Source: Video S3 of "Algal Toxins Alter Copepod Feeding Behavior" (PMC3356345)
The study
The authors use high-speed digital in-line holography to film wild female copepods, Acartia tonsa, swimming freely in a small seawater container. They compare behaviour without prey and with different single or mixed algal diets, some of them toxic, and classify and time each behavioural event.

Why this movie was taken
It is one of three short sample clips illustrating the behaviour categories used for scoring. It is a single greyscale view under a collimated red laser (632.8 nm), with no stain or fluorescent marker; contrast comes from laser light and its interference fringes. The large dark object is the copepod. The small ringed spots are not labelled, and the diet in this clip is not stated. Holograms were recorded at 250 frames per second (4 ms apart), but whether these 11 frames are consecutive is not stated. There is no clock or scale bar; the study used 19.2 or 4.1 µm per pixel, and the copepod's size here suggests the latter.

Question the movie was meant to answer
What do the copepod's body and appendages do during this event, and does its position or orientation change?

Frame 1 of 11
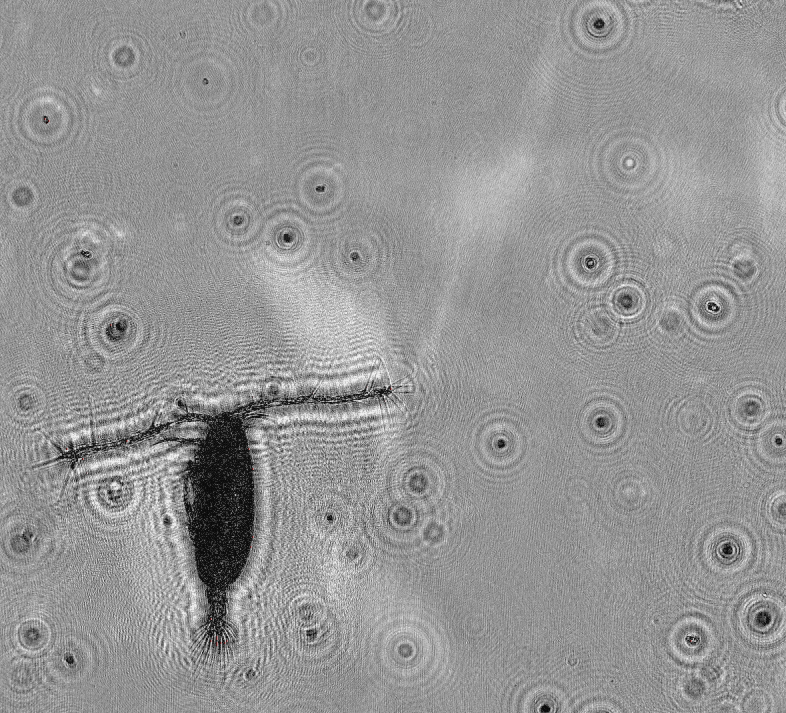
The animal is an adult female *Acartia tonsa*, about a millimetre long, holding the spread posture a copepod keeps between bursts of swimming. Her oval prosome holds the gut, the muscles and the limb bases, and the narrow urosome behind it ends in a fan of caudal setae. Both antennules reach out sideways almost straight, their long setae splayed near the tips. In copepods these setae are mechanosensory and chemosensory, detecting water disturbed by prey or predators; those of *A. tonsa* surround the antennule shaft, which may help her sense flow in three dimensions (PMC3384626). The outstretched antennules also add drag that slows sinking.

Short processes just behind the antennule bases are probably the second antennae. Dark limb shafts lie folded along one flank at mid-body, which probably marks her ventral side and means she is seen obliquely, although individual mouthparts and swimming legs cannot be told apart. From other work, *Acartia* alternates between slow sinking while it listens for prey, beating its cephalic appendages to draw a feeding current, and jumping by striking the swimming legs backward in sequence while the antennules fold. The study asks how diet, including toxic algae, shifts the time given to such behaviours.

Here she is head-up, if the top of the view is up, with antennules open and tail in line, so no power stroke is under way. The surrounding particles are probably algal cells. One frame cannot distinguish resting, sinking and feeding; later limb movement or displacement should.

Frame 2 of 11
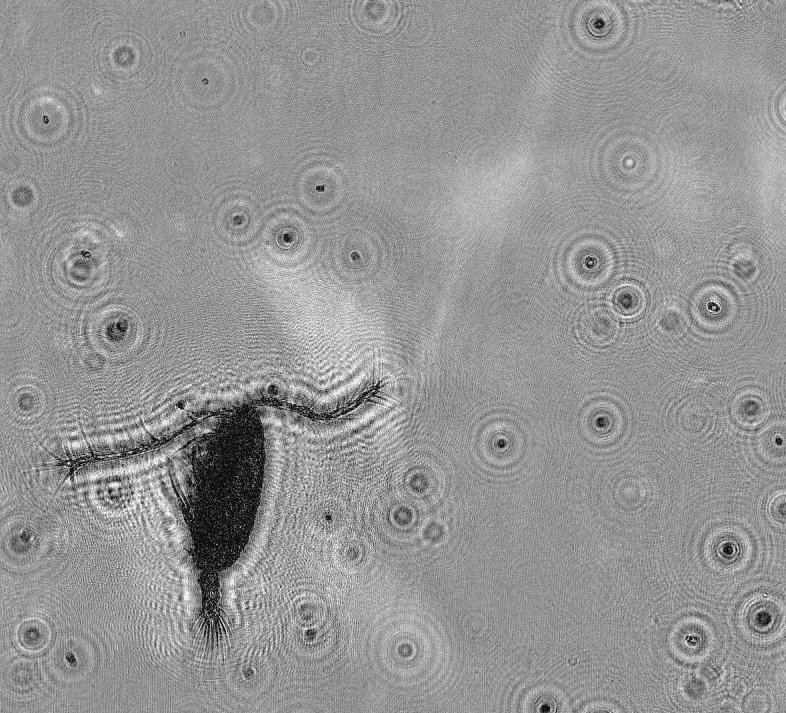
The female has begun an active event that starts to turn her, so passive resting or sinking no longer explains it. The process I took for a second antenna, which stuck out sideways, now slants backward, so her cephalic limbs are probably sweeping toward the tail. Farther back on the same flank, bristled limbs have lifted away from the body. They are rooted in the rear half of the prosome and still point headward and outward, which is how swimming legs look as they leave their forward resting position; in the study's separate hop clip they pass through this pose just before striking. Here they look cocked rather than already pushing.

The prosome tilts roughly 10 degrees away from the limbs, head dorsally if that flank is ventral, and its centre shifts headward by only about a twentieth of its length while the surrounding particles stay put. So small a movement fits thrust from the cephalic limbs acting ventral to her centre of mass, although an early contribution from the legs cannot be excluded.

The antennule on the side she leans toward bends backward midway while its tip barely moves; the opposite one stays extended. The bend could be passive, as the base pushes toward a tip held back by drag, or the start of active folding. The urosome keeps its direction and trails without flexing strongly.

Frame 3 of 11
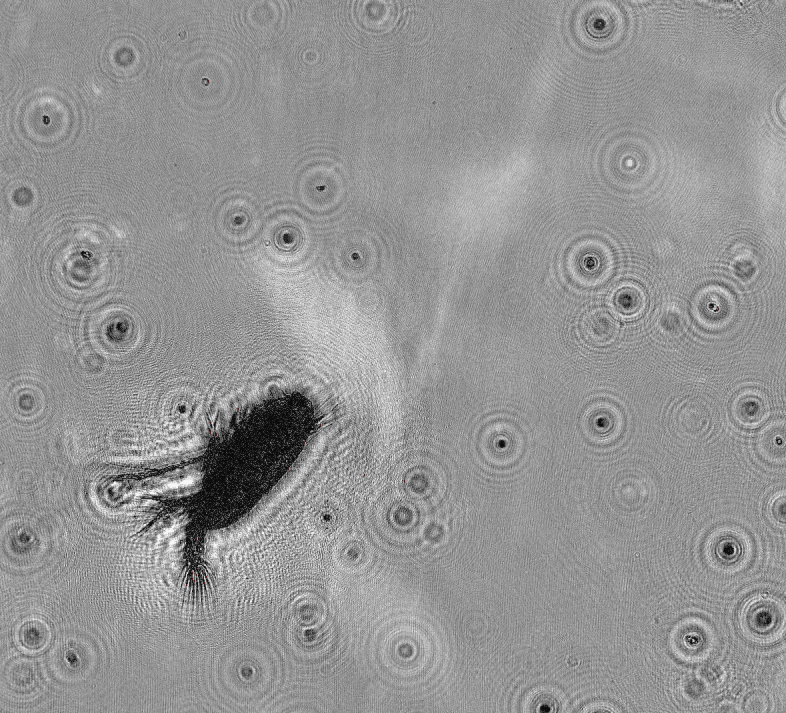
The female has launched a jump with a sharp turn. Her swimming legs have swung from pointing headward to pointing ventrally and backward: a bristled fan near the rear of the prosome now shows them in their power stroke. Shorter cephalic limbs also project farther forward. Her antennules have left the outstretched posture. One trails backward from the ventral flank as a dark, thin shaft, its tip lagging behind the advancing head; the other shows only as a tuft of bristles beside the dorsal side of the head, probably its setae as the shaft folds back or is seen foreshortened. Folding cuts drag just when thrust is needed, and in other copepods the antennules likewise fold before the legs strike (PMC3384626).

The prosome now tilts roughly 40 degrees, head dorsally, and has moved about a quarter of its length headward while nearby particles barely shift. The urosome keeps nearly its former orientation, so it is bent dorsally by about 40 degrees relative to the prosome. Muscles may be holding it there as a rudder, reinforcing the dorsal pitch, or it may simply lag behind the turning body.

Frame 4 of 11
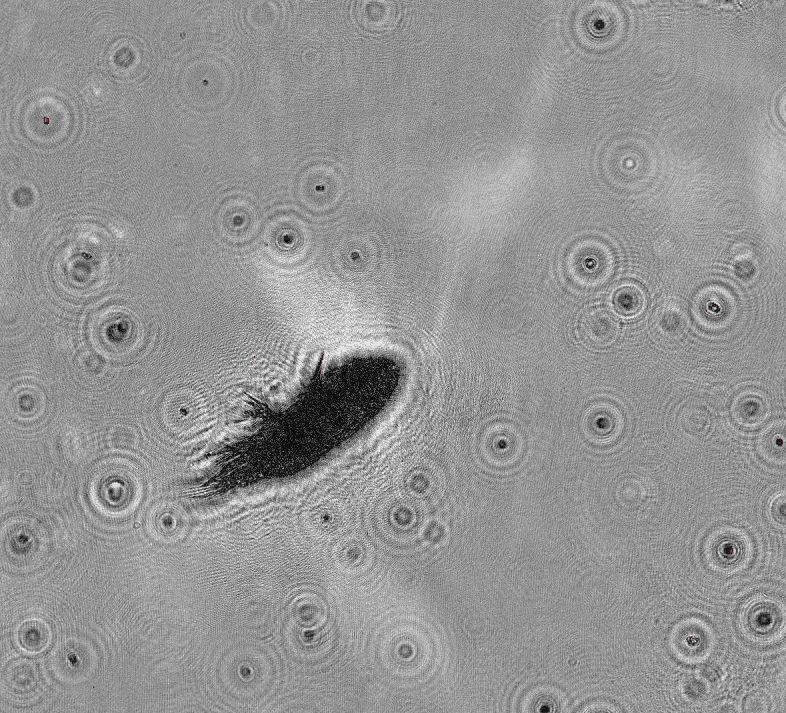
The female now drives forward at full power, and the event shifts from mainly turning to mainly travelling. Her head advances more than half a prosome length while nearby particles barely move, yet the prosome tilts only about 13 degrees further. The urosome turns much more, swinging from its dorsal bend to roughly in line with the body, with its caudal setae gathered into a narrow trailing bundle. A passively dragged tail would also straighten as she accelerates, so this swing alone does not show whether ventral flexor muscles are pulling; either way it may help check the pitch.

Bristled limbs lie swept back beside the urosome, probably swimming legs near the end of their power stroke. Another fan still stands out from the rear half of the prosome, pointing outward and backward. Its position and direction suit a more anterior swimming-leg pair striking later, in the rear-to-front order of other copepods, better than a feeding limb. A short, stiff process nearer the head is more likely a cephalic limb. The antennule shaft no longer projects ventrally, so both antennules are probably folded along her body, reducing drag.

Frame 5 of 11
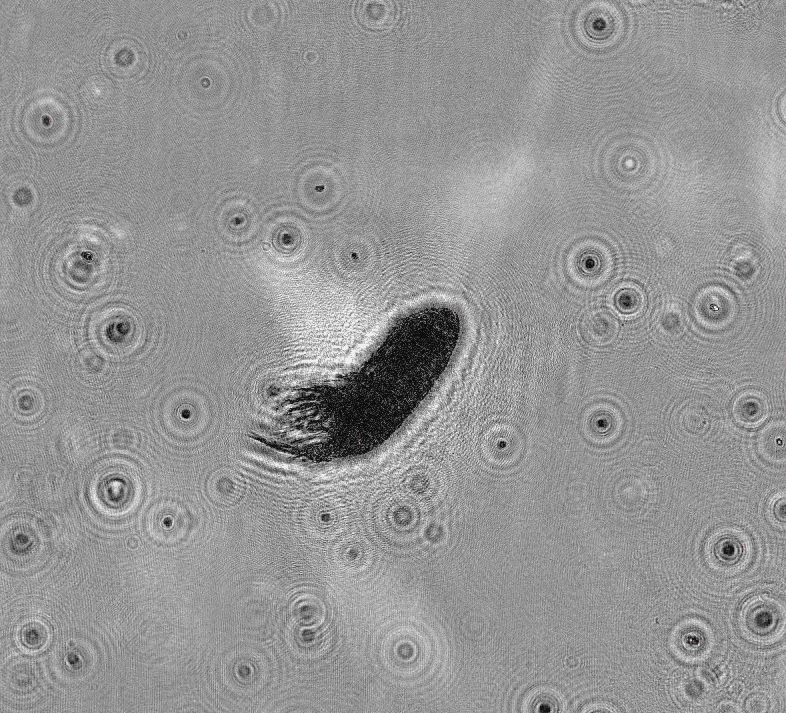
The female is finishing her power stroke and checking the dorsal turn. Her head advances about 0.4 of a prosome length, less than last interval, but the prosome swings back roughly 15 degrees, head ventrally, so the pitch has reversed. Meanwhile the urosome flexes ventrally, its setae pointing sideways from her path instead of trailing behind. Passive drag would align the tail with her track, so this strengthens the case for active ventral flexor muscles. Bending would rotate the tail and prosome in opposite directions, as seen here, and the tail's sweep through the water probably adds a corrective torque.

The fan that stood out from the rear half of the prosome has swept back and now lies among the bristled limbs bunched ventral to the urosome. That fits an anterior swimming-leg pair striking last, though a folded feeding limb remains possible. The short process near the head has also disappeared against the body, and no antennule projects, leaving a streamlined front for coasting.

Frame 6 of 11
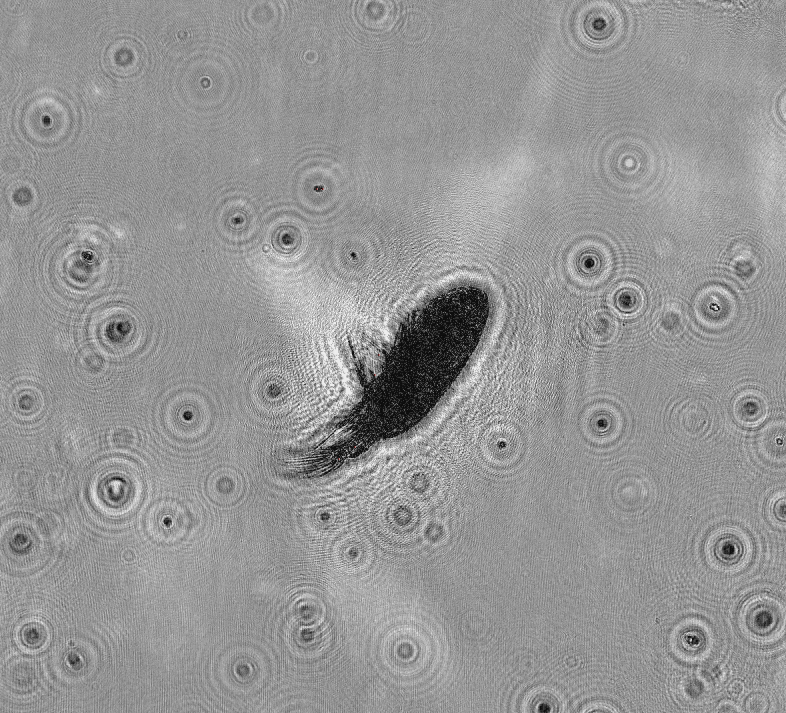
The female has finished pushing and is coasting while her swimming legs appear to begin their recovery. Her head advances only about 0.2 of a prosome length, half the previous step, as expected once thrust stops and water drag slows so small a body. The bristled limbs bunched ventral to the urosome have largely swung forward: one shaft with fine setae now stands nearly at right angles to the mid-ventral flank, and shorter bristles show nearer the head. In other copepods, the legs strike one after another but return together, with setae folded to limit backward thrust; that probably explains this reset, though some of the forward bristles may be reopening feeding limbs.

The urosome swings back from its ventral flexion to nearly in line, with its caudal setae fanned out, while the prosome holds its heading. The turn has therefore stopped for now. No antennule stands out yet; the thin shafts beside the urosome may be folded antennule tips or trailing leg setae.

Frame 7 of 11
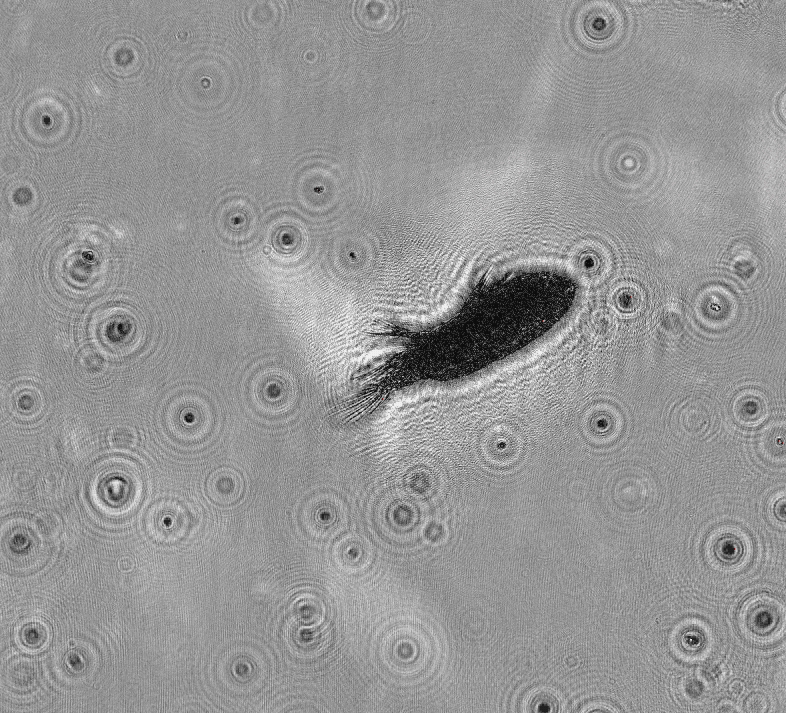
The female has kicked again, so frame 6 was a brief reset between strokes rather than the end of the jump. The bristled limbs that stood out from her rear ventral flank now sweep backward, close to the urosome, and her head has advanced about half a prosome length, more than double the previous step, while nearby particles hardly move. That renewed thrust after a reset strengthens their identification as swimming legs.

Dorsal pitch also resumes, with the prosome turning roughly 25 degrees away from the limbs. The urosome straightens from a slight ventral bend to lie in line with the prosome, its setae trailing at most a touch dorsally. That is far weaker than the roughly 40-degree dorsal bend of the first stroke. In both strokes the tail turns less than the prosome, as a lagging tail would, so the repeat does not establish active dorsal flexion; the off-centre ventral thrust may be enough to drive the pitch.

Shorter bristles farther forward keep projecting; they may be feeding limbs, or anterior legs yet to strike. No antennule has reopened, which fits escapes described in other copepods, where one antennule stroke precedes several cycles of the swimming legs (PMC3384626).

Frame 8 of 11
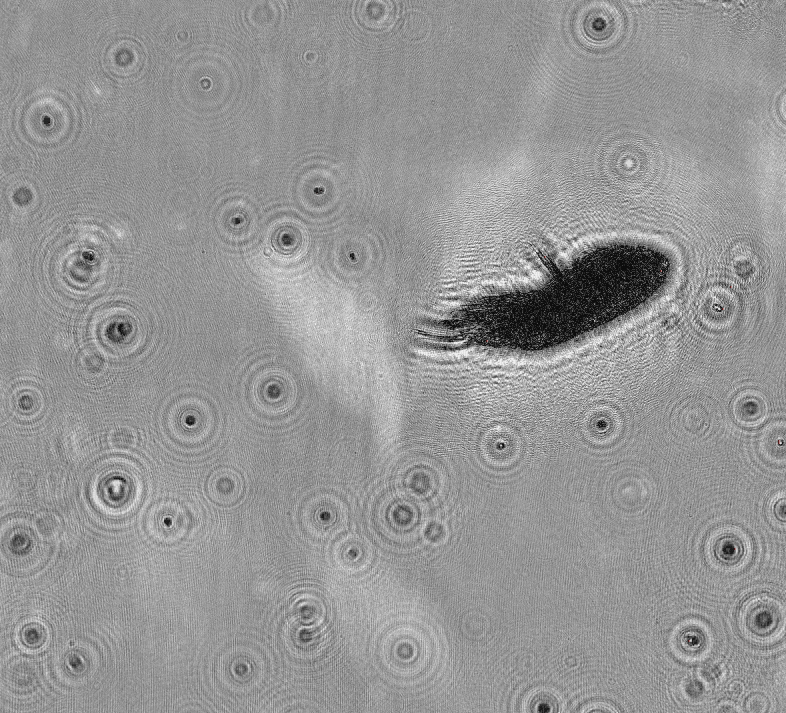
The female is driving through the later part of her second kick, with the turn now nearly checked. Her head advances a little over half a prosome length again, so thrust is being sustained, but the prosome keeps almost the same tilt. The urosome meanwhile swings from roughly in line with the prosome to a clear ventral bend of about 30 degrees, its caudal setae drawn into a narrow trailing bundle. The tail swung in the same ventral sense in the first kick as its dorsal pitch faded, which is consistent with a stereotyped muscle program in which ventral flexion balances the off-centre leg thrust. Water drag on the tail may assist.

The hindmost bristled limbs now lie packed against the urosome, probably at the end of their stroke. One stiff bundle still stands out from the mid-ventral flank, more prominent and slightly farther from the head than before. It may be the anterior leg pair striking last, but it is rooted farther forward than the late-striking fan of the first kick, so a feeding limb is at least as likely. Neither antennule has visibly reopened.

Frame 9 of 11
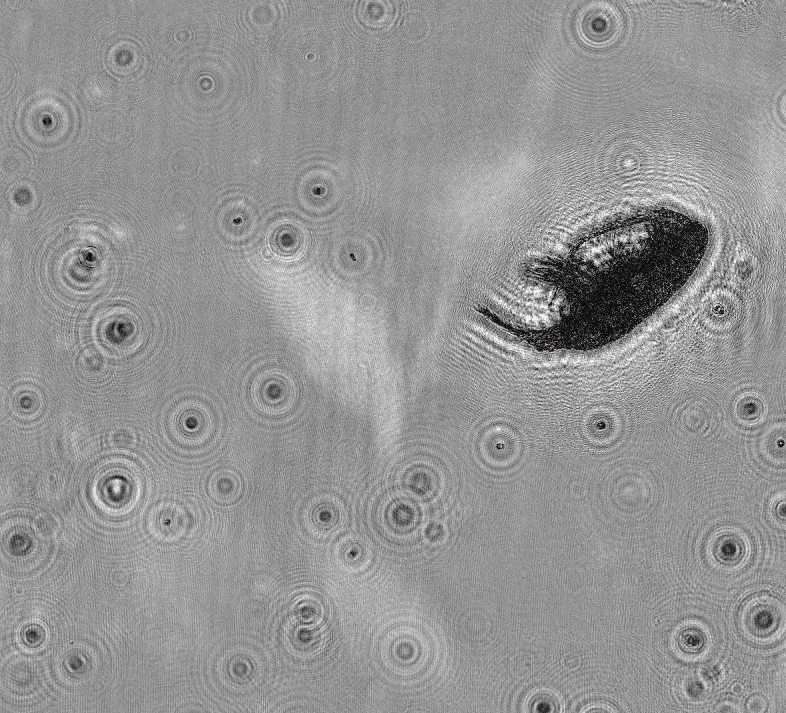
The female's second kick is running out, and she brakes the dorsal turn with her tail while her legs probably begin to recover. Her head advances only about a quarter of a prosome length, roughly half the previous step, as expected if thrust has fallen and drag is slowing her. The prosome swings back roughly 15 degrees, head ventrally, while the urosome curls strongly toward the ventral side. This repeats the pairing seen late in the first kick, and a curl this tight across her path is hard to explain by drag, so active flexor muscles are likely.

The limbs packed against the urosome have separated from it, and a bristled fan now stands off the rear ventral flank. The hind legs are probably swinging forward there, perhaps overlapping an anterior pair finishing its backstroke. A thin shaft arches along the ventral flank from near the head, probably a folded antennule lifting slightly away from the body, although a feeding limb is possible. Neither antennule has spread outward.

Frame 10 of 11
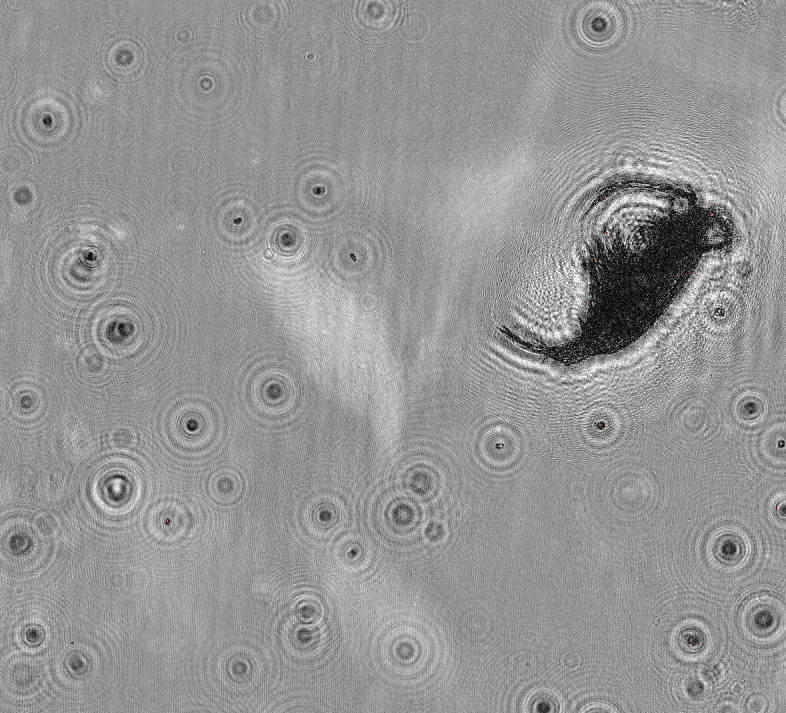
The female is ending the jump and beginning to reopen her antennules, the step that returns her from streamlined kicking to the spread posture. The shaft that arched along her ventral flank now bows well clear of it, with its root at the head and its tip still trailing backward. That favours an antennule over a feeding limb. A small loop has also appeared at the front of the head, probably the base of the other antennule swinging forward and seen foreshortened. Muscles at the bases probably lead the opening while water drag holds the tips back; the raised drag should also help brake her.

Her body advances only about a tenth of a prosome length, so thrust has stopped. The bristled fan at the rear flank is gone, leaving short bristles farther forward, as expected if the swimming legs have swung forward to rest. The prosome nevertheless keeps rotating, another 12 degrees or so head ventrally, which cancels the rest of the dorsal pitch added by the second kick and returns her to about the heading she held between kicks. Her urosome stays tightly flexed ventrally while she is almost stopped. Drag from forward motion can hardly hold it there, so sustained flexor contraction is likely.

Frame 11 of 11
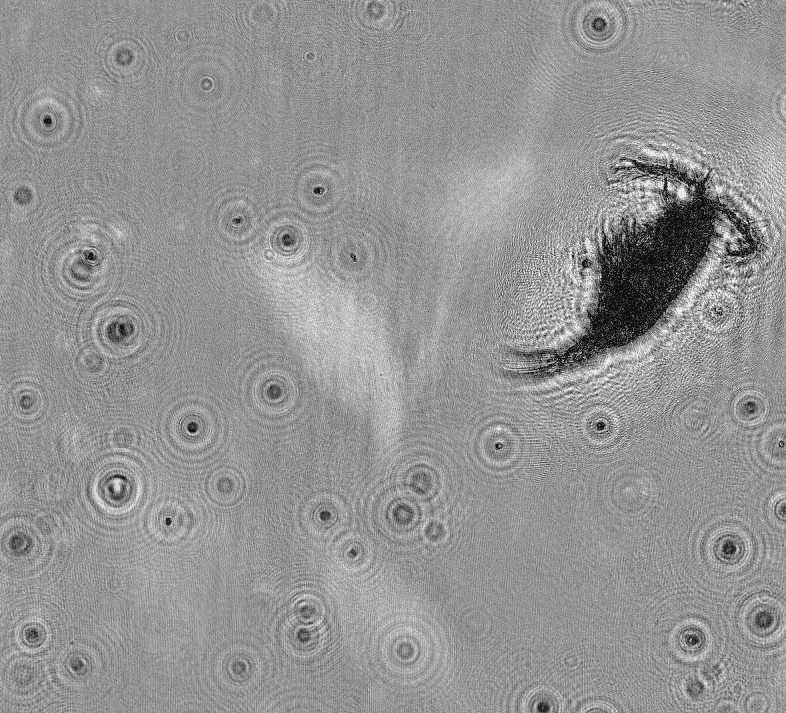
The female has completed the jump and is returning to her listening and drag posture by spreading both antennules. The ventral one has swung out from her flank to stand off the head with its long setae splayed. The loop at her forehead has unfolded into the other antennule, reaching dorsally with its outer part still hooked back. This supports last frame's reading of the loop, and the lagging tip fits opening from the base outward.

Her body advances only about a tenth of a prosome length with little change in heading, so she is nearly stopped. The urosome relaxes much of its ventral curl and its caudal setae fan out, probably as the flexor muscles release. Short bristles along the mid-ventral flank are probably feeding limbs, but feeding is not shown.

Overall, two kicks carried her between two and three prosome lengths, by summing the steps, and left her tilted roughly 40 degrees dorsally: a jump that repositions and reorients her.

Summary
The female turns muscle power into a short jump: swimming legs push, antennules control drag, and the urosome probably steers. Times assume consecutive frames (4 ms apart), which is unconfirmed. She starts with antennules spread (frame 1, 0 ms). In frame 2 (4 ms) a cephalic limb slants back and the swimming legs lift; by frame 3 (8 ms) the legs sweep backward, the antennules fold and she turns sharply. The first kick drives her forward through frame 5 (16 ms), and she slows while the limbs reset in frame 6 (20 ms). A second kick drives frames 7-8 (24-28 ms) and fades by frame 9 (32 ms). The antennules begin reopening in frame 10 (36 ms) and are largely, but not fully, spread in frame 11 (40 ms).

Her body travels about 2.7 prosome lengths, roughly 2.0 mm at 4.1 µm per pixel, peaking near half a prosome length per frame in each kick (close to 0.1 m/s on those assumptions). Known from other copepods, the legs strike in sequence and return together (PMC3480368); these frames fit that but do not resolve individual pairs.

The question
The movie answers partly on appendages and clearly on movement. Her body moves far while particles hardly shift, and it ends tilted a little under 40 degrees from its starting heading (compare frames 1 and 11). The tilt rises to about 55 degrees by frame 4, swings back to 37 by frame 6, rises to 66 by frame 8, and returns to 37 by frames 10-11. The second kick therefore adds distance but no lasting turn. Her track runs about 60 degrees from her first heading, so her path turned more than her body. The antennules fold by frames 3-4 and reopen in frames 10-11. Bristled limbs, probably swimming legs, sweep back in frames 3-5 and 7-8. The urosome is bent about 40 degrees dorsally in frame 3, only in line in frame 7, and ventrally late in both kicks. This is a two-kick jump; the study's separate hop clip shows one leg stroke. Limb identities, the jump's trigger and any feeding remain unresolved.

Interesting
1. Her urosome flexes ventrally late in both kicks as the prosome swings back, and stays curled when she has almost stopped. I am fairly confident this is active. The dorsal bend early in the first kick is different: the tail merely keeps its direction while the body turns, so lag could explain it. Faster filming of many jumps, with a drag model of a passive tail, would test both.

2. She may roll as well as turn, so some "dorsal pitch" may be yaw. The evidence is weak: limbs stand in profile along one flank in frames 4-9, but frames 1 and 11 both show antennules on either side with limbs on that same flank, as an oblique view would. Three-dimensional reconstruction of the holograms or a second orthogonal view would test it.

3. Her antennules show no reopening between kicks and spread only as she slows. One antennule stroke followed by several leg cycles is known in copepod escapes (PMC3384626), and holding them folded may save drag. I am fairly sure of the sequence, but not its control. Comparing single- and multi-kick jumps, with muscle recordings if feasible, would test it.

